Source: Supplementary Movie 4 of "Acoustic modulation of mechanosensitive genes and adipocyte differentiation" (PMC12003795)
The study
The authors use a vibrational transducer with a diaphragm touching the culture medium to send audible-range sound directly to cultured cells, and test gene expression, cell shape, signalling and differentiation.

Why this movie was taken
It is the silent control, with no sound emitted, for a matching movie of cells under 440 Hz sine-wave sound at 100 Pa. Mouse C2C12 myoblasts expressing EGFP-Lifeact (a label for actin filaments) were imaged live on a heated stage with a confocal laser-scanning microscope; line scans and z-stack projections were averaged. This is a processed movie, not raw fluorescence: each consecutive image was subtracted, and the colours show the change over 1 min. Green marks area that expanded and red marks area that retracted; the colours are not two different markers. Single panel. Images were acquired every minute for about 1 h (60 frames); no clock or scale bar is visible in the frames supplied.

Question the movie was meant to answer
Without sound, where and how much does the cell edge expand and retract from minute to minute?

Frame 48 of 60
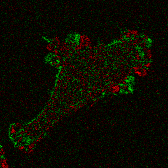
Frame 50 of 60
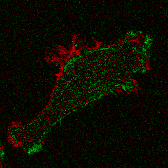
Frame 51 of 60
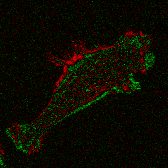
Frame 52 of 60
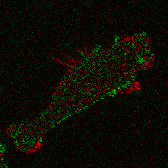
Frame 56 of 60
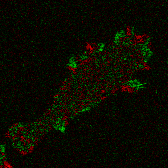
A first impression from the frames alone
One failing corner releases, and the whole neck shifts toward the opposite side over several minutes. In frames the horn-side corner withdraws in radiating streaks at 50 and 51. A curved band of new Lifeact signal appears just inside the new margin. The opposite flank gains only a thin line at 50 but a much stronger one at 51, and the shift fades over the following minutes. At least one straight fibre outlives the sheet. The corner had been extending with the horn-side neck bowed toward it at 46-48, so it looks load-bearing. Established: in other cells, cut stress fibres recoil and then relax viscoelastically. Inference: this is a spontaneous equivalent, in which loss of one adhesion cluster rebalances tension across the cell without a laser cut. Adhesion and myosin are not imaged.

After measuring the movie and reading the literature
Cell's neck shifts sideways after corner pulls away
In one untreated mouse muscle-precursor cell, a single large corner collapse was followed by a sideways shift of the narrow part of the cell of about 1.4 micrometres over six minutes; why it happened was not tested.

The cause of this event was not tested, and there is one large event in one cell. No adhesion, myosin or force marker was imaged, and the only other cell, under sound, offers no comparable corner loss. Nothing here concerns sound.

A spread cell is held in shape by anchored corners with actin-rich edges slung between them. Here an unstimulated C2C12 myoblast lost a corner, and the Lifeact source movie, which aligns exactly with the difference movie, shows what followed. Over raw frames 45-49 both edges of the neck moved 1-2 px toward the corner. Over 50-53 the corner lobe collapsed; cell area fell 18% in four minutes, more than twice any other such fall. One straight filament outlived the sheet by two frames.

The neck then moved away. From raw 50 to 56 the opposite flank advanced 4.1 px and the corner-side edge receded 3.6 px: a midline shift of 3.8 px, about 1.4 µm and over twice the largest earlier six-minute change. A background speck moved little. The flank did not lead: its steps were 0.6 px in the minute of main corner loss and 1.6 px in the next. Both edges slowed with a time constant near four minutes in the preferred tracker, but the flank's slowing was not resolved by a second tracker, which also found the neck narrowing by about 1.5 px. A block in the broad body did not move, so the neck swung; the whole cell did not translate.

The first reader's observation holds, with one correction: the green band inside the new margin is mostly the old rim arriving, brighter by at most about 9%.

The simplest reading is that a load-bearing anchor failed and the neck settled toward its remaining anchors. Counting against a general rule, three smaller lobe losses in the same cell gave midline shifts within the ordinary range, two in the predicted direction and one opposite, and lobe area and flank steps were uncorrelated beforehand. Possible rear-tip movement in the same minute leaves a coordinated contraction open.

The comparison with a cut stress fibre is weak. The nearest paper opened found isolated fibres relaxing in 2.3 seconds, about a hundredfold faster. Adhesion sliding, peeling or remodelling might set the slower rate.

The paper's Fig. 3, Supplementary Fig. 7 and text neither describe nor plot the event. Release and recoil of an adherent edge are familiar. What is left as new is one measured neck shift, worth repeating with faster imaging of paxillin and myosin and with cut corners.

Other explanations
1) Active contraction or polarity change that both withdraws the corner and moves the neck, about 22%. For: minute-scale kinetics; a new lobe on the opposite flank from about raw 56-58; possible rear-tip movement in the same minute. Against: the lobe follows most of the shift. Cannot be excluded.
2) Independent actin-driven protrusion of the flank, about 7%. Against: the horn-side edge recedes by a similar amount and the flank gain is a smooth rim.
3) Chance overlap of edge fluctuations, about 5%. Against: the midline change is over twice the largest earlier 6-min change. For: n is 1, and smaller lobe losses give no clear shift.
4) Stage drift or focus, about 1%. Against: averaged speck shift under 0.3 px, and the broad-body block did not move.
Separately, new Lifeact assembly as the meaning of the inner green band is mostly rejected: rim displacement explains it, though a rise of up to 9% is not excluded.

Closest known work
Nearest opened: PMC4812326. Microsurgery frees a peripheral stress fibre, which straightens within seconds and relaxes with tau 2.3 s; arc shape is attributed to a balance of line and surface tension, and disrupting adjacent adhesions led to progressive detachment. Same: shape changes when a mechanical constraint is lost. Different: imposed cut, single fibre, seconds.
PMC4559901 (opened in passages): laser-cut stress fibres retract as Kelvin-Voigt cables, followed for 80 s; imposed and faster.
PMC8942371 (opened in passages): Rac1/RhoA and traction in spontaneous edge cycles; no flank shift in the passages read.
PMC1440757 (Kumar 2006, cut fibres and cell shape): not in the open collection. Trailing-edge retraction with recoil (Chen 1981) is recalled, not opened, and would make release and recoil familiar.
LEFT AS NEW: one measured example of a neck moving sideways by about 1.4 µm over minutes after a spontaneous corner collapse.

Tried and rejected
Intensity-peak ridge tracking jumped to internal fibres at s46-66 on the flank; fixed-threshold edges ran into the late flank lobe after raw 56. Steepest-gradient tracking was preferred after viewing the overlays, so the choice of tracker was not blind. All three trackers give the same direction of movement; they disagree on width and on the flank's slowing. Block matching is not independent in the neck and unreliable at one body block (a -6.2 px jump at r 0.5). My earlier statements that the cell ends stayed in place and that lobe loss does not generally move the neck were too strong and are withdrawn. Ten literature searches, limited to open titles and abstracts, found no matching report; that is weak evidence of absence.

